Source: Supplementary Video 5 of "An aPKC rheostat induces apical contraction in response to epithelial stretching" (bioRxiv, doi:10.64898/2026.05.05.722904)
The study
The authors use the follicle cells of Drosophila egg chambers, an epithelium surrounding the germline cyst, with the apical side facing the germline. They inhibit the apical kinase aPKC with drugs and examine polarity proteins, including its substrate Yurt, and cell shape.

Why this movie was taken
It tests the role of Yurt in the response to aPKC inhibition. A living egg chamber, cultured ex vivo, is treated with 10 µM CRT90, an aPKC inhibitor. Green is Neon-Rok, endogenously tagged Rho kinase, an activator of Myosin. Red is nls-RFP, a nuclear marker; follicle cells lacking red nuclei are homozygous yurt[E55] null mutant clones, and follicle cells with red nuclei carry functional Yurt and serve as internal controls. Single panel; the caption gives 1 frame every 5 min for 40 min (this file has 8 frames, with no printed clock). Scale bar 10 µm.

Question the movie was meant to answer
After the inhibitor is added, what happens over time to Rok distribution and cell shape in follicle cells with and without Yurt?

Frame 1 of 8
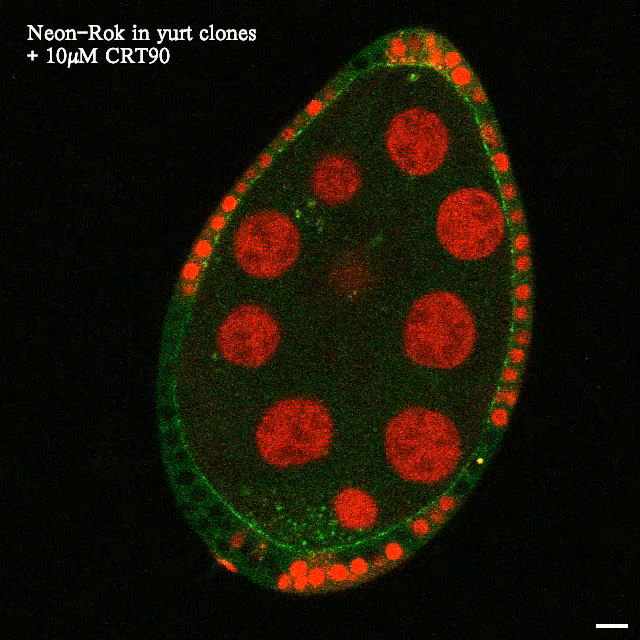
The follicle cells form a one-cell-thick epithelium around the growing germline cyst, with their apical surfaces pressed against it. Rok phosphorylates Myosin's regulatory light chain, so where Rok accumulates indicates where contractility can be activated, though Neon-Rok does not report force itself. From other work, apical actomyosin helps this epithelium resist germline growth, and aPKC phosphorylates Yurt to keep it off the apical domain, while Yurt in turn antagonises apical aPKC and Crumbs. Acute inhibition by CRT90 therefore asks what apical Rok does when aPKC activity is lost, and whether Yurt is needed for that response.

At this point, polarity looks largely intact. Neon-Rok forms a thin, nearly continuous apical line against the germline, in both the nls-RFP-positive control cells and the yurt clones, so Yurt is not required for Rok to be apical. The largest clone covers one flank toward the end opposite the narrow tip; smaller ones interrupt the control epithelium elsewhere. Its line is fainter in places, and its cells look taller, possibly because of the section angle. Control cells along the flanks are low cuboidal, with no obvious apical constriction. The large nuclei inside are mostly those of polyploid nurse cells. How long the drug has acted is not shown, so this is the earliest available state rather than a proven untreated baseline.

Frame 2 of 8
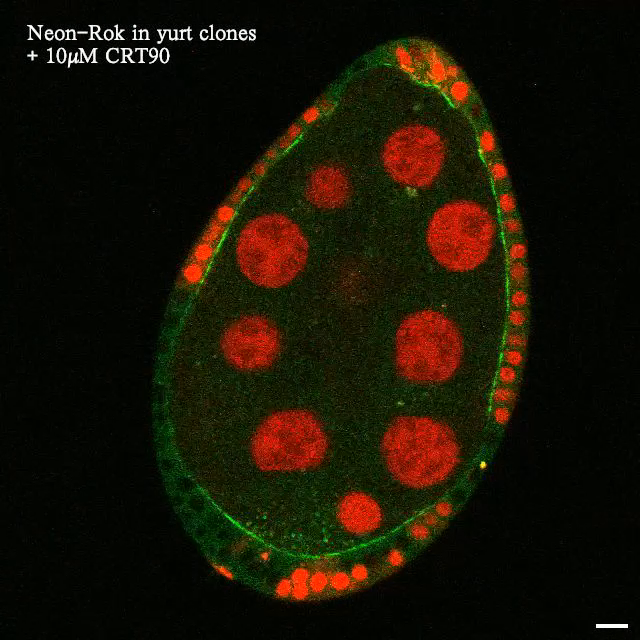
The control follicle cells are concentrating Rok at their apical cortex, while most yurt mutant cells are not. Over about 5 min, Neon-Rok along the nls-RFP-positive flanks sharpens from a thin, beaded line into one roughly a third to a half brighter. It drops sharply where clones begin, and the line in the large flank clone has become fainter. A difference between neighbours within one chamber argues against a general focus or brightness change.

Losing aPKC activity probably lets unphosphorylated Yurt enter the apical domain, from which aPKC normally excludes it by blocking its Crumbs-dependent recruitment (PMC8282337). There it could directly or indirectly promote Rok accumulation. In mammalian epithelia, aPKC can also phosphorylate ROCK and suppress its junctional localisation (PMC7954791), but that route alone would not explain the need for Yurt. The line also brightens at the broad end, including beside apparently mutant cells; oocyte cortex may contribute there.

Shape is changing at the same time. Rok-rich control cells near the narrow tip now bulge slightly inward, and those beside clones on both flanks are more than 1 µm thicker, at about 8 µm. The large clone has instead thinned from about 8 to 6 µm. Such opposite changes on one flank fit control contraction pulling on mutant neighbours, although the section has moved slightly.

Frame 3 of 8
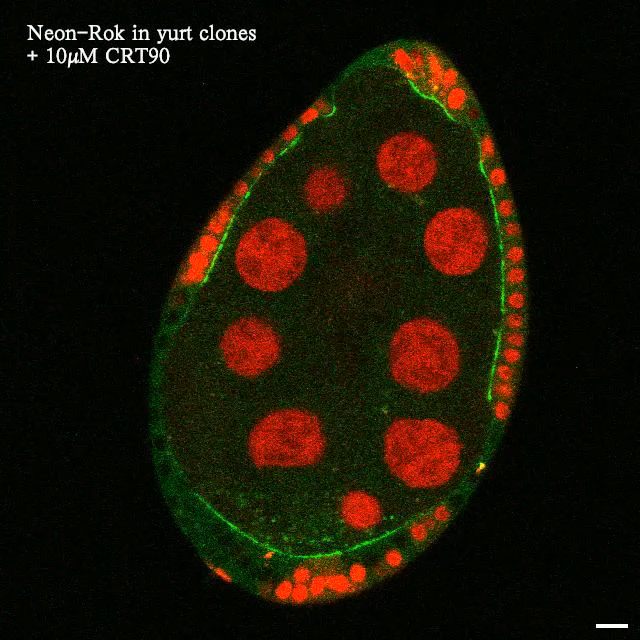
The control cells beside clones are still adding apical Rok and have probably begun to turn it into contraction. Their Neon-Rok line is about a third brighter than 5 min earlier, and the cells are now about 9 µm thick on both flanks. Along the long nls-RFP-positive flank, the line spans a slightly shorter arc, and its end beside the broad-end clone has drawn back more than the nuclei beneath it. That mismatch suggests apical surfaces are shortening faster than whole cells, although a small shift in section could contribute. On the opposite flank, control nuclei crowd together next to the large clone. At that patch's other edge, toward the narrow tip, Rok-rich membrane now curls inward into a hook where it meets mutant cells, and the tip cells keep their inward bulge.

The yurt clones change the opposite way. The large clone still lacks a sharp apical Rok line and has thinned to about 5 µm, and so has the small clone at the broad end of the long flank. These cells are probably being stretched by contracting neighbours, since their weaker apical actomyosin would resist less. A small break in the control line could be early tearing or an uneven section. The broad-end line persists, its cellular source still unresolved.

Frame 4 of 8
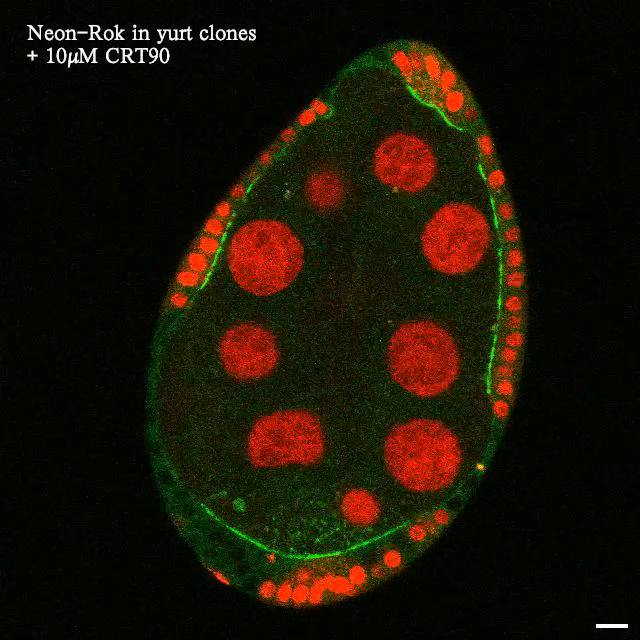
The control cells bordering both flank clones are thickening further, and the response is uneven within the control epithelium. They are now about 10 µm tall beneath a still brighter Neon-Rok line, as expected if Myosin is narrowing their apices. In the middle of the long flank, cells stay near 7 µm, so the change is concentrated toward the clone. A further control nucleus has come into view at the edge of the large clone, beyond the end of the Rok line. It was barely visible before, so it probably entered the section and does not by itself show that the apical surface shortened.

Farther toward the narrow tip in the same patch, control cells lose much of their continuous Rok line, and the hook is smaller and dimmer. These cells were already low and their height is little changed, so there is no clear sign that they are being stretched. Having Yurt does not ensure that every cell keeps the response, though a tilted section could also dim the line.

The tip cells' Rok-rich surface now ends farther inward, separated from the long flank's line, which has shortened slightly at both ends. Both flank clones continue to thin, to just under 4 µm, without a sharp Rok line, consistent with passive stretching.

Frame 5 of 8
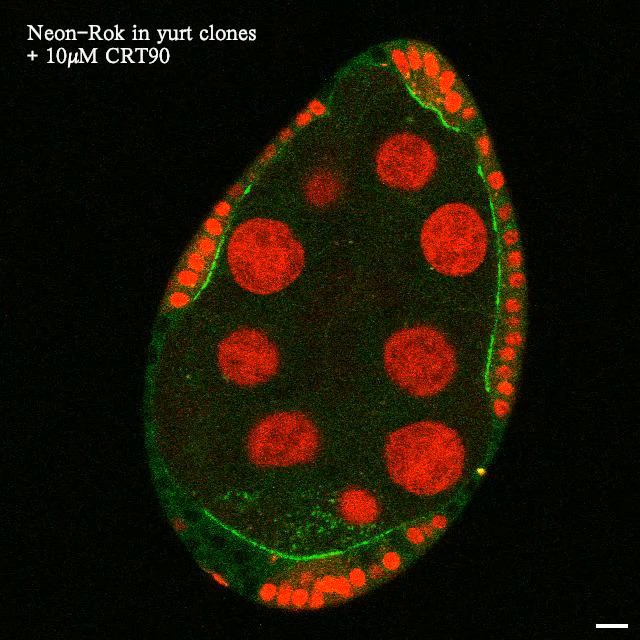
The control cells beside the large yurt clone keep contracting, or at least thickening, while most of the tissue slows. Over this interval they grow from about 10 to 11 µm tall, their Neon-Rok line brightens a little more, and their apical surface curves farther into the germline. On the long control flank, the line stays strong with nearly unchanged ends, its cells thicken little, and its gap from the tip cells persists. The tip cells keep their inward bulge, and their apical line looks slightly more wavy, perhaps from uneven tension between neighbours.

Toward the narrow tip in the patch beside the large clone, the control cells' Rok line has almost disappeared and the hook at the mutant border is gone. These cells remain as low as at the start, so what they lose is apical Rok rather than height. Either their response was transient or the section now misses their apical cortex.

The mutant cells on both flanks hold at about 4 µm, roughly half their starting thickness, and still lack a sharp Rok line. The persistent contrast supports a requirement for Yurt in sustaining apical Rok, not just in starting its accumulation.

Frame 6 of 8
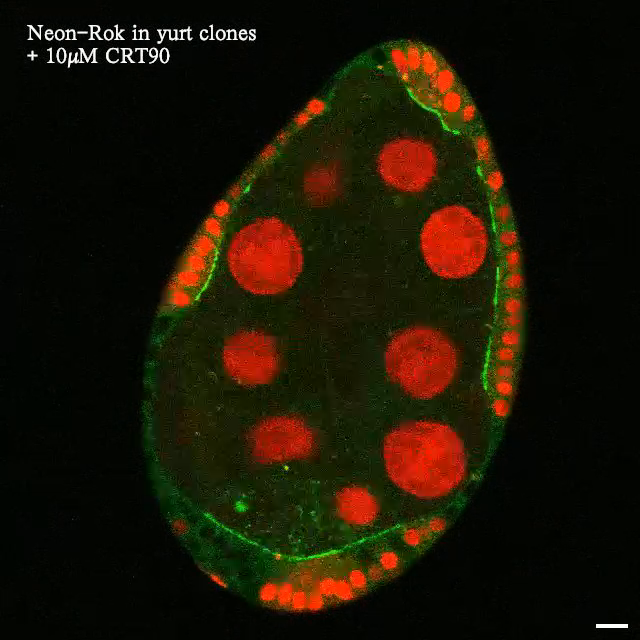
The control cells keep Rok at their apical cortex, with no new phase of contraction clear in this interval. Near the narrow tip, their inward bulge persists and the Neon-Rok line along it looks more kinked, probably because apical tension differs from cell to cell. On the long control flank, the line keeps nearly the same ends, but its middle is fainter and more broken. Some nurse-cell nuclei also change apparent size, so a small focus shift could explain this as well as uneven Rok loss.

Beside the large yurt clone, control cells remain crowded and thick, while the mutant cells stay thin without a sharp apical line. This step at the genotype boundary fits control cells pulling on less resistant neighbours, though tension is not measured. At the broad end, the line still runs beside apparently mutant cells, so either the oocyte cortex contributes or the need for Yurt differs by region.

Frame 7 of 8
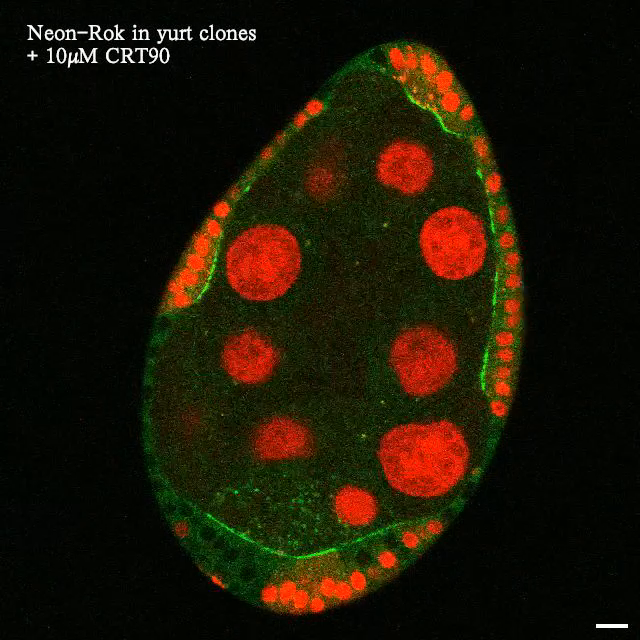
The control epithelium seems to have settled into a steady, Rok-rich state, with little new shape change over this interval. On the long flank, Neon-Rok keeps nearly the same ends, and the weak stretch in its middle persists without clearly widening, so it does not look like a progressing tear. The tip cells remain bulged inward beneath a continuous, wavy apical line. Beside the large yurt clone, control cells hold at about 11 µm and stay crowded up to the genotype boundary, whereas the mutant cells are only about 3 µm thick in the middle of the clone and lack a sharp line. A plausible reading is that apical contraction in control cells is now balanced by resistance from the germline and neighbouring cells.

At the broad end, nls-RFP-positive cells lie under the central part of the Rok line, where enrichment is expected. Only its portion beside dark nuclei is puzzling, and oocyte cortex could still supply that signal. Altered nurse-cell nuclear outlines point to a continuing focus change, so subtle intensity changes are unreliable.

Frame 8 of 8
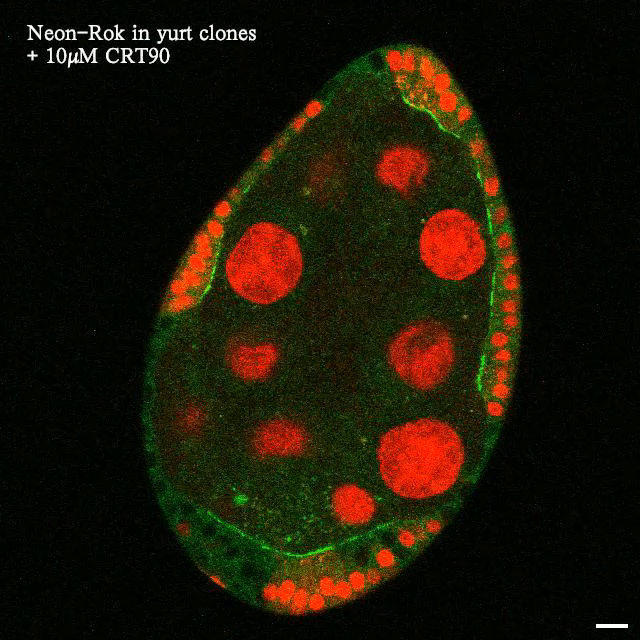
The control epithelium keeps its Yurt-dependent Rok enrichment to the end, about 35 min after the first frame, without further shape change. On the long flank, the Neon-Rok line is still segmented, and the part nearest the broad end still sits slightly farther inward than its neighbour. The cells beneath it remain about 11 µm tall, so this step marks earlier, uneven thickening rather than a new local constriction. The line dims at the tip, beside the large clone and at the broad end, and several nurse-cell nuclei change outline, so a changed focal plane could explain much of the late loss.

The tip cells remain bulged, and control cells beside the large yurt clone stay thick and crowded, while the mutant cells remain thin without a sharp apical line. Overall, the movie supports Yurt promoting apical Rok when aPKC is inhibited. Contraction of control cells and passive stretching of mutants remain inferences, and Rok beside dark nuclei at the broad end is unresolved.

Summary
The follicle epithelium encloses the germline with its apical side inward, where Rok can activate Myosin. At the first frame (0 min), Neon-Rok forms a thin apical line in both control and yurt mutant cells, which have similar thickness (about 7 to 8 µm). By about 5 min, most control cells have brightened this line while it fades in the flank clones. Rok then keeps rising in control cells beside the clones until about 15 to 20 min, reaching about twice its starting level. Shape changes in parallel: these control cells thicken to about 11 µm by 25 min, and the tip cells bulge inward from about 5 min. The flank clones thin to just under 4 µm by 15 min, and the middle of the large one reaches about 3 µm. The pattern then holds to 35 min, with late dimming partly from focus drift. Probably, unphosphorylated Yurt promotes apical Rok, and the resulting contraction stretches less resistant neighbours.

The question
The movie answers this clearly for the flanks, less so for the broad end. Yurt-containing cells gain apical Rok by frame 2 and those beside clones keep it through frame 8, while flank clones lose their line, with the contrast ending at genotype boundaries. Yurt is therefore needed for the Rok increase there, though not for the initial apical Rok in frame 1. Control cells beside clones become about 1.7 times thicker while flank mutants thin by half or more, mostly between frames 1 and 4. This fits apical contraction stretching mutants, but cell outlines and tension are not visible, and all measures come from one drifting section. There is no untreated chamber. In a companion movie of the study, however, posterior follicle cells insensitive to the drug keep steady apical Rok over 14 min, so imaging alone need not raise it.

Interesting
1. Yurt-containing cells do not all respond alike. On the long flank, cells beside the clone thicken strongly while mid-flank cells change little. In the other control patch, low cells toward the tip gain Rok briefly (frames 2 and 3), then lose it with little height change. A free border with soft mutant cells may permit contraction that control neighbours resist. Moderately sure; a tilted section could contribute. Test with 3D imaging of membrane and Myosin markers in wholly control epithelia.

2. A Rok line persists beside apparently mutant nuclei at the broad end, where these cells also stay thick, and it brightens only briefly (frame 2), while the control pole beside it keeps rising to frame 5. Oocyte cortex may supply the signal, or posterior cells may need Yurt less. The line is clear, its source unknown. Test by tagging Rok only in germline or follicle cells.

3. Mutant flank cells flatten while losing apical Rok. Pulling by neighbours, intrinsic loss of contractility or germline pressure could each explain this; follicle cells lacking Myosin light chain are stretched by germline growth (PMC5805408). Thinning is clear, its cause uncertain, though its speed and match to neighbour thickening favour pulling. Test by treating wholly mutant epithelia, and by laser-cutting control apices to see whether mutants recover height.

